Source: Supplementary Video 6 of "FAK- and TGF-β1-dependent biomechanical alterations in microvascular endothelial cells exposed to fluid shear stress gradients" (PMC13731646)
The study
The authors grow human microvascular endothelial cells as monolayers, expose them to fluid flow with spatial shear stress gradients using an impinging jet device, and measure how the cells move and how hard they pull on their substrate. They also test signalling pathways with inhibitors and recombinant protein.

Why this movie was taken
It is a test of TGF-β1 without any flow. HMEC-1 (human dermal microvascular endothelial) monolayers sit on a soft (3 kPa) collagen-coated polyacrylamide hydrogel with embedded fluorescent beads (not shown) for traction force microscopy. Top row: vehicle control. Bottom row: 10 ng/mL recombinant TGF-β1, added 2.5 h after recording starts; the row label reads "No recombinant protein" before that. Columns: phase contrast; deformation of the gel (labelled ECM deformations, colour scale 0 to 1 µm); traction stresses (0 to 50 Pa). The inset in column 3 plots strain energy, the mechanical work the cells do on the gel, over time. One frame every 10 min, 0.17 to 40 h. Scale bar 300 µm.

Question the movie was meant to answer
Does adding TGF-β1 affect the forces the monolayer exerts on its substrate, or the appearance of the cells, compared with vehicle?

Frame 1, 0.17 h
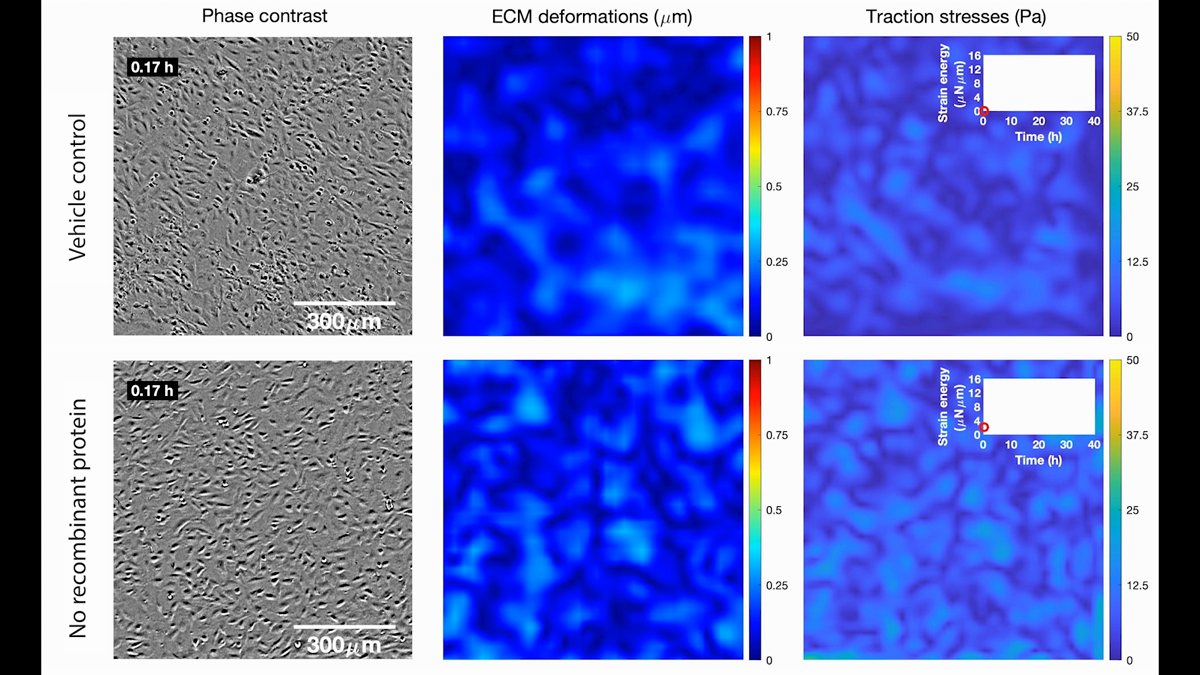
Each monolayer of human dermal microvascular endothelial cells is a contractile sheet. Myosin II pulls on actin bundles inside each cell, integrin adhesions pass that pull to the collagen-coated gel, and VE-cadherin junctions pass some of it to neighbours. The 3 kPa gel yields slightly, so its displacement reveals the traction, and strain energy sums the work the cells do on it.

TGF-β1 is about to test that machinery without flow. In other endothelia it acts through ALK5 or ALK1 receptors and Smads, and through faster RhoA signalling; over many hours to days it can promote stress fibres, matrix adhesion and a more mesenchymal form. A transcriptional response should therefore build over hours. A response is not guaranteed: TGF-β2 at a lower dose raised strain energy in umbilical vein monolayers but not in HMEC-1 (PMC6890669).

At present neither sheet has received the protein. Both look confluent, with closely packed, mostly elongated cells that share one broad orientation across each field. Both pull weakly: the gel is displaced by at most about 0.3 µm, and traction mostly stays below about 15 Pa. The baselines differ, however. The sheet destined for TGF-β1 already pulls harder and more evenly, with mean traction near 7 Pa against 4 Pa and strain energy near 2 µN·µm against almost zero for the control, so each must be judged against its own start.

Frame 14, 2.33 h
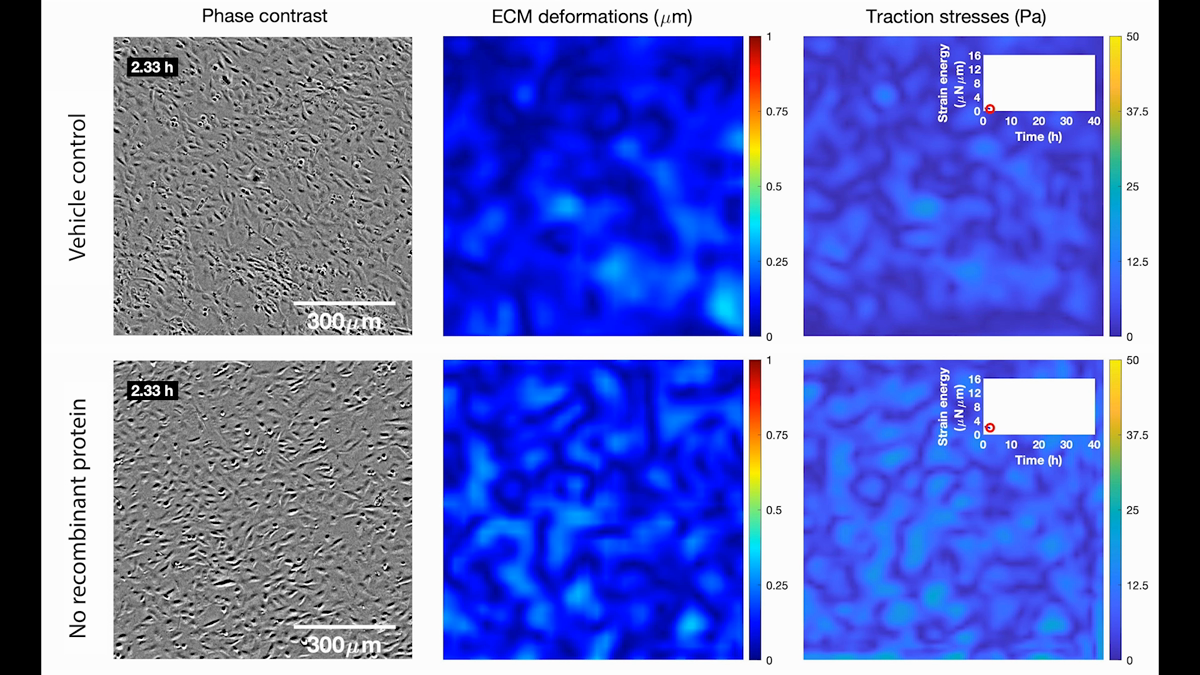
Both sheets hold a steady level of contraction while redistributing where they pull. Strain energy stays near 0.75 µN·µm in the control and near 2.2 µN·µm in the other sheet, which has still not received TGF-β1, so this is the baseline against which any response must be judged.

Beneath that constant total, individual sites of pulling in the lower sheet are short-lived. Most patches of gel displacement there appear, fade or move within tens of minutes, and after an hour the pattern only weakly resembles its earlier self. The cells stay confluent and elongated and are visibly on the move, faster than in the control. Adhesions and actomyosin bundles probably assemble and release as cells shuffle past one another, so that local gains and losses cancel across the sheet. The control pattern lasts longer: one broad region keeps displacing the gel throughout, reaching about 0.35 µm at its margin, although traction there remains low. Slower cells may share a longer-lasting coordinated pull, but slow gel drift could contribute to so smooth a displacement.

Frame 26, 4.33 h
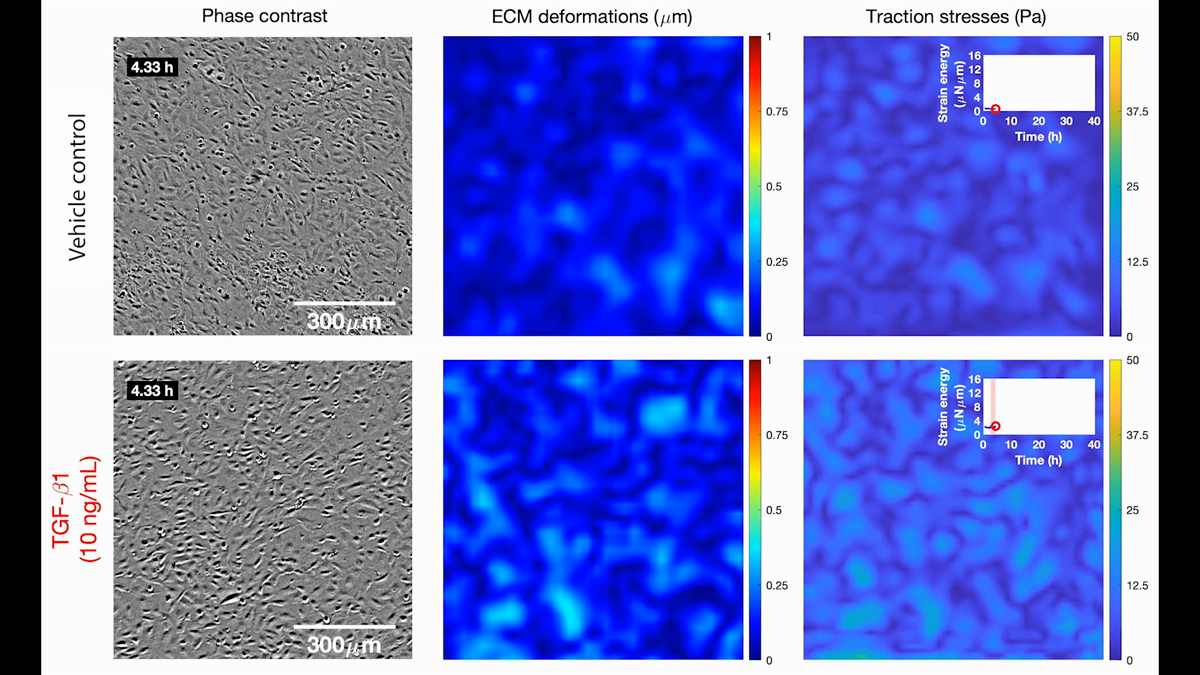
TGF-β1 has now been on the lower sheet for nearly two hours, yet the cells have barely changed how hard they pull. Strain energy is about 2.3 to 2.5 µN·µm, perhaps edging upward, and the cells stay confluent and elongated. A few pulling sites now displace the gel by about 0.35 to 0.4 µm over somewhat broader patches, which could mean that neighbours are starting to pull together. Such patches still come and go, as they did before treatment, so this is not yet a clear response.

Both fields shift by a few micrometres at 2.5 h, when the protein goes in, but energy does not jump in either sheet, so neither the handling nor the protein sets off a large, rapid RhoA-driven contraction. In other cells, receptor activation and Smad phosphorylation take under an hour, but making new contractile and adhesion proteins takes longer, so signalling may be under way without mechanical output.

The control sheet stays near 0.7 µN·µm. Its broad displaced region has weakened and broken into smaller patches, which suggests the shared pull there was only longer-lived, not permanent, though easing gel drift could contribute.

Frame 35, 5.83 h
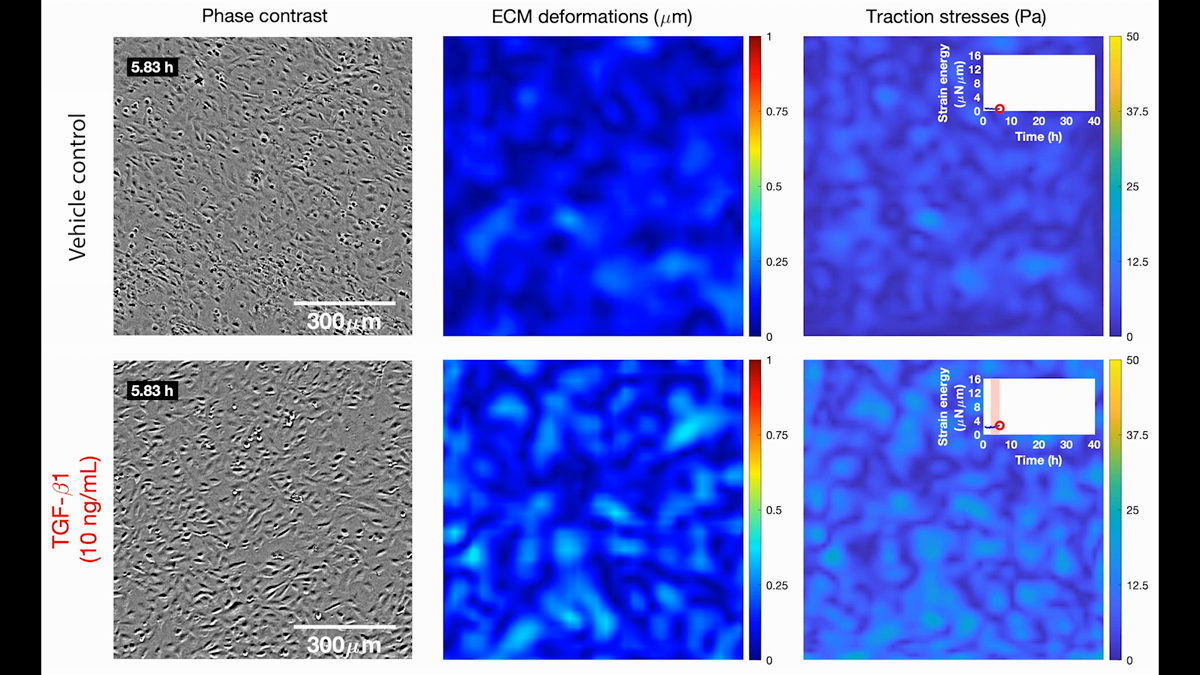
Just over three hours after TGF-β1 arrived, the treated sheet has begun to pull slightly harder across many sites. Strain energy is near 2.7 µN·µm, about a fifth to a quarter above its baseline and, since about 5 h, above the range it covered before treatment. The step is still small enough that slow drift of the culture could explain it. Moderate traction is spread fairly evenly, mostly around 10 to 20 Pa at the stronger sites, while the cells stay confluent and elongated.

One group of treated cells holds the gel displaced at roughly the same place for about an hour, reaching around 0.43 µm before easing slightly. Adhesions and actomyosin bundles there may be turning over more slowly, or neighbours may be pulling in step, but a single site cannot show a sheet-wide effect.

In the control, displaced patches link into an arc and then separate again while energy stays near 0.7 µN·µm, so untreated cells also show passing coordination. Any TGF-β1-driven build-up of contractile or adhesion proteins has yet to produce a clear mechanical response.

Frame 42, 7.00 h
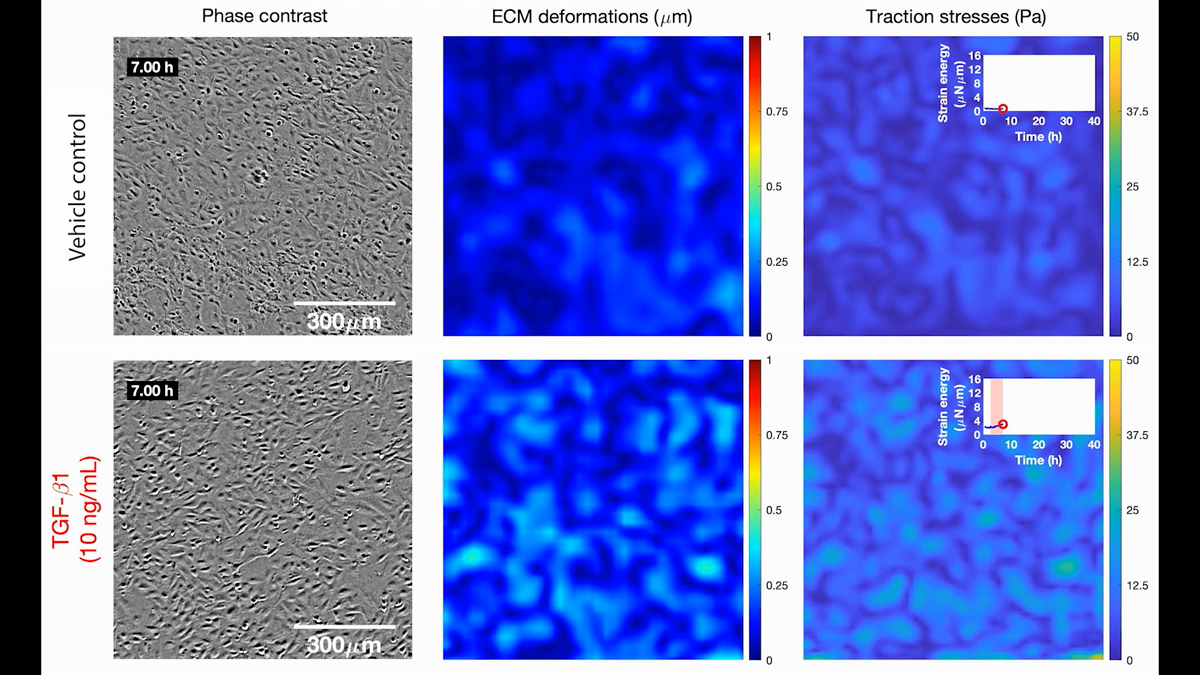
The TGF-β1-treated sheet is now probably pulling harder. About 4.5 h after the protein arrived, strain energy has crept from about 2.7 to 3.1 µN·µm, while the control stays near 0.7 and its patches of displaced gel fade to mostly below 0.25 µm. The rise is small but continues the earlier drift, and it is shared across the sheet: more sites exert 15 to 20 Pa, and one away from the margin reaches above 25 Pa.

Single sites still turn over. One group of treated cells held the gel displaced by up to about 0.45 µm for most of an hour and has now eased, even as the total work edged up, so the gain does not depend on that group alone.

This slow onset would suit Smad-driven production of contractile or adhesion proteins, though gradual RhoA activation could look the same. The cells remain confluent and elongated, with no obvious change in form.

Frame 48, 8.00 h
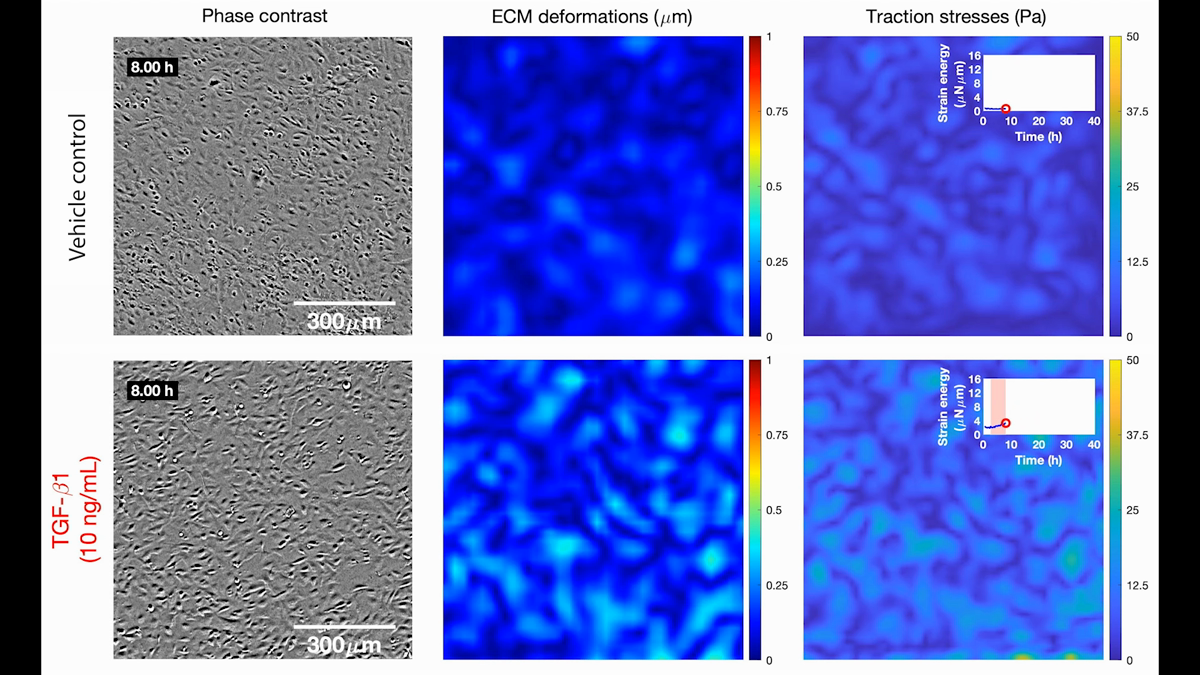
The TGF-β1-treated sheet keeps strengthening its pull gradually, now 5.5 h after the protein arrived. Strain energy has edged up to about 3.4 µN·µm, roughly half again its own baseline, while the control stays near 0.7. On an elastic gel, energy grows with about the square of traction, so this gain needs only about a quarter more traction on average, and that is what the traction map shows. It appears as many sites at 15 to 20 Pa rather than a few intense ones. Another untreated static sheet in the same study drifts up by nearly half over about ten hours, so the size of the rise alone does not yet prove a TGF-β1 effect.

Treated cells still redistribute their pulling sites within tens of minutes, with peak gel displacement near 0.4 µm. TGF-β1 has therefore not locked adhesions in place; more probably, each site carries somewhat more myosin-driven tension.

In the control, the broad displaced region breaks into small patches, mostly below 0.3 µm, without any change in energy. Treated cells remain confluent and elongated, with no clear change in form.

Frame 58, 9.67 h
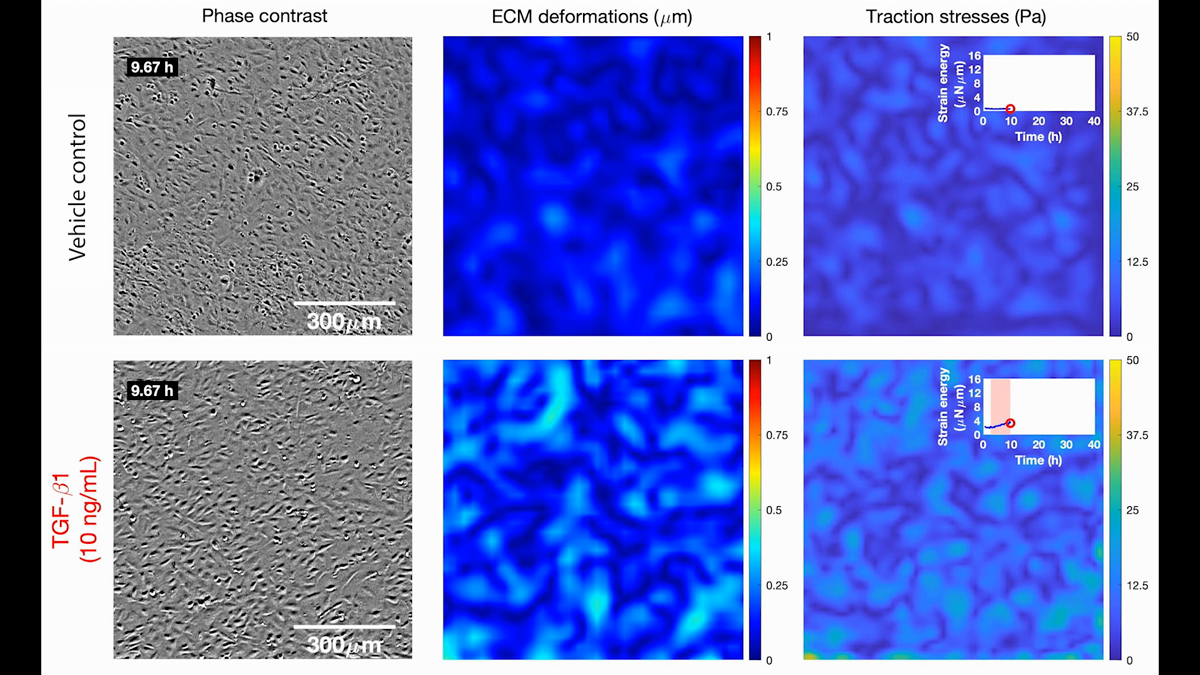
The TGF-β1-treated sheet is holding its modest gain in contraction, now about 7 h after the protein arrived. Strain energy is about 3.5 µN·µm, so the climb has been slight since 8 h, while the control stays near 0.7 with gel displacement mostly below 0.3 µm. The early response is therefore a slow drift with no sudden surge.

What stands out is how the pull is organised. A curved band of displaced gel, roughly 200 µm long and so spanning several cells, forms in the treated sheet and lasts more than an hour, reaching about 0.42 µm. Traction beneath it remains moderate, so neighbours are probably pulling the same way, their small forces adding up through the elastic gel. Meanwhile the earlier isolated peak of about 25 Pa fades without lowering the total, and other sites still turn over. Whether TGF-β1 favours such coordination is uncertain, since the control also formed a passing arc. Treated cells remain confluent and elongated.

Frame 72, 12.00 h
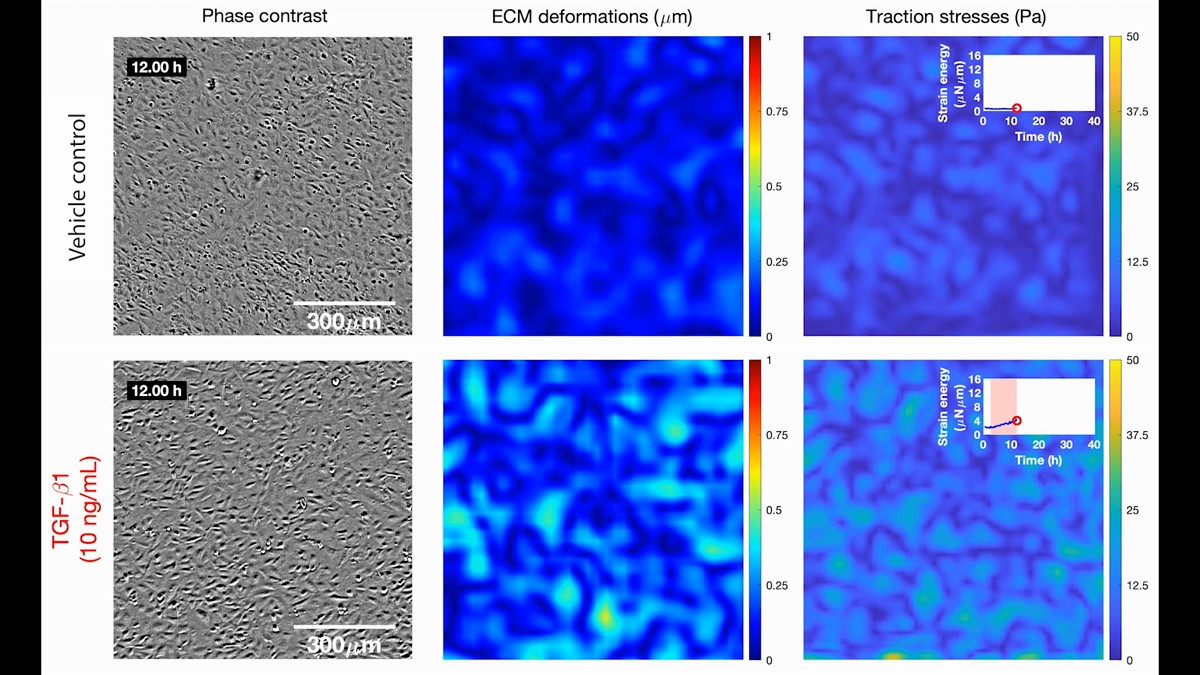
The TGF-β1-treated sheet resumes its climb, and by 9.5 h after the protein arrived it does about 4.2 µN·µm of work on the gel, roughly twice its own baseline. The control is slightly up, at about 0.9 to 1 µN·µm, with gel displacement mostly under 0.3 µm. Time in culture therefore produces only a small rise in this control, although another untreated static sheet in the same study gained nearly half over a similar period; a doubling goes beyond both.

Doubled energy implies roughly 40% more traction on average, and treated cells now reach 20 to 25 Pa at many scattered sites. Pulling groups still turn over: the curved band strengthens to nearly 0.5 µm, then disperses within half an hour, while another group builds and holds a similar displacement for over an hour. A third now reaches about 0.6 µm. Replacement sites are therefore often stronger, probably because cells carry more active myosin or better-reinforced adhesions.

The slow, sustained gain favours progressive remodelling, possibly Smad-driven, though prolonged RhoA signalling remains possible. Treated cells stay confluent and elongated.

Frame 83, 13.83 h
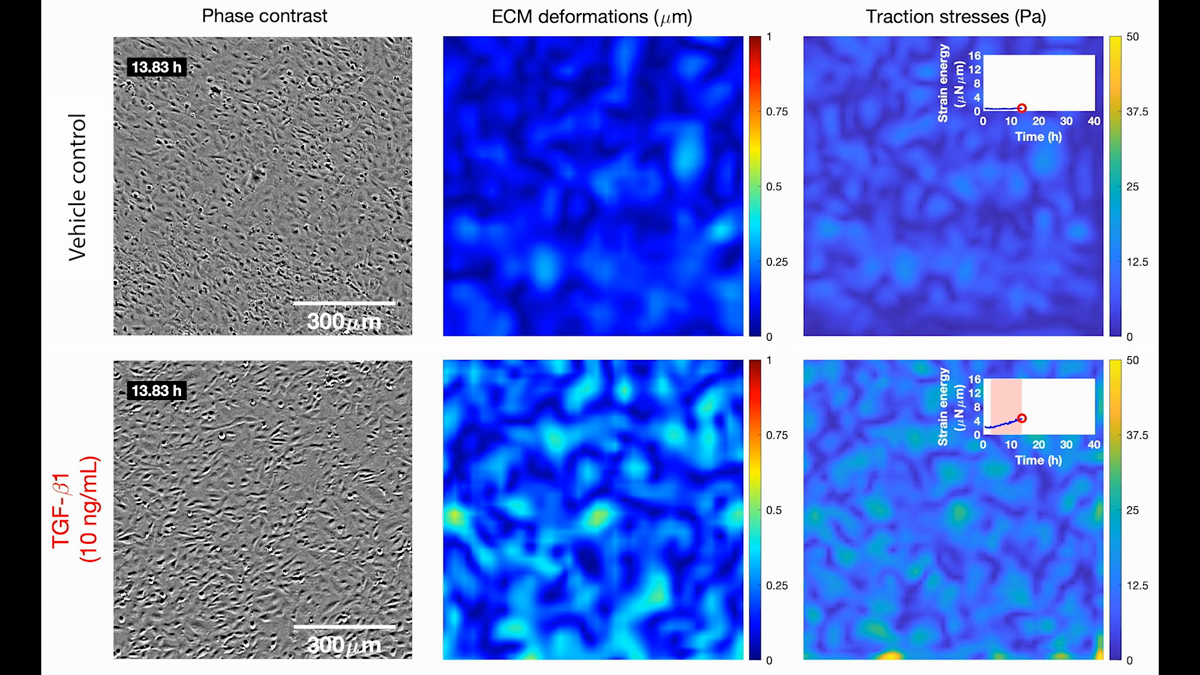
The TGF-β1-treated sheet gains only a little contractile work, reaching about 4.5 to 5 µN·µm some 11 h after the protein arrived, while it reshuffles its pulling sites. Within the interior of the field, average traction stays near 10.7 Pa and the strongest sites are no stronger than at 12 h, so most of the visible gain lies toward the margins. The group that displaced the gel by about 0.6 µm relaxes within roughly 40 minutes, and a band spanning several cells builds, holds until about 13.2 h and breaks up. Smaller groups elsewhere take over, some reaching about 0.5 µm and 25 to 30 Pa. Losses and gains thus nearly balance: adhesions and actomyosin still turn over, but the level of tension already reached is kept, as expected if TGF-β1 has raised contractile capacity in most cells.

The control cells also form a few firmer sites: one strengthens over more than an hour to about 0.35 µm. Their energy remains near 0.9 µN·µm, so persistent local pulling alone is not a TGF-β1 effect. Treated cells remain confluent and elongated, with no obvious change in form.

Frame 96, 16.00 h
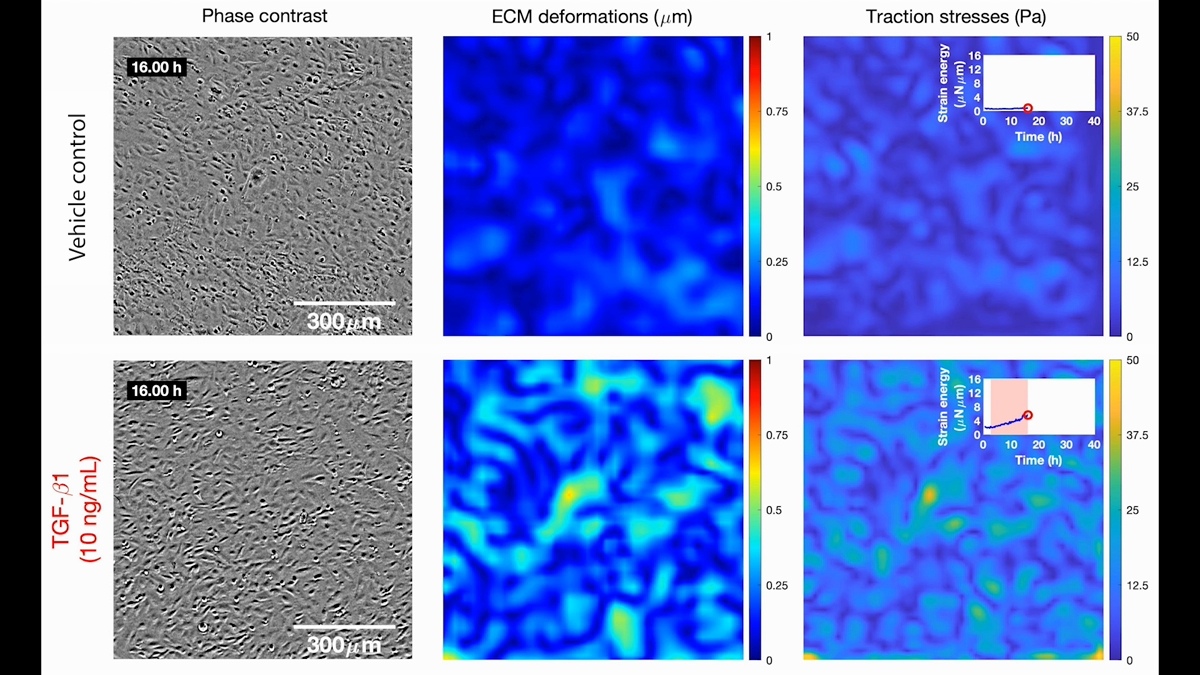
The TGF-β1-treated sheet gains tension again and now concentrates some of it into sharper sites. Energy jumps by about 1 µN·µm near 14.2 h, when many compact groups pull at once, falls partly back within half an hour, and then rises to between 5.5 and 6 µN·µm about 13.5 h after the protein arrived. That is about 2.7 times its baseline, or roughly two-thirds more traction on average.

One interior group of treated cells builds its pull within about an hour, displacing the gel by about 0.7 µm by 15.7 h and then stretching into an oblique streak. Unlike the earlier bands, it sits over intense traction, near 40 Pa, so cells there are probably pulling hard through reinforced adhesions and aligned actomyosin, not merely adding up small forces. Other sites near 0.5 to 0.6 µm still come and go, so turnover continues at a higher tension.

The control's firmer sites from 13.8 h fade and weak ones replace them, with energy still below about 1 µN·µm. Treated cells remain confluent, and their bodies have become about a tenth more slender on average since the start, too little to notice in any one cell; control cells show no such trend.

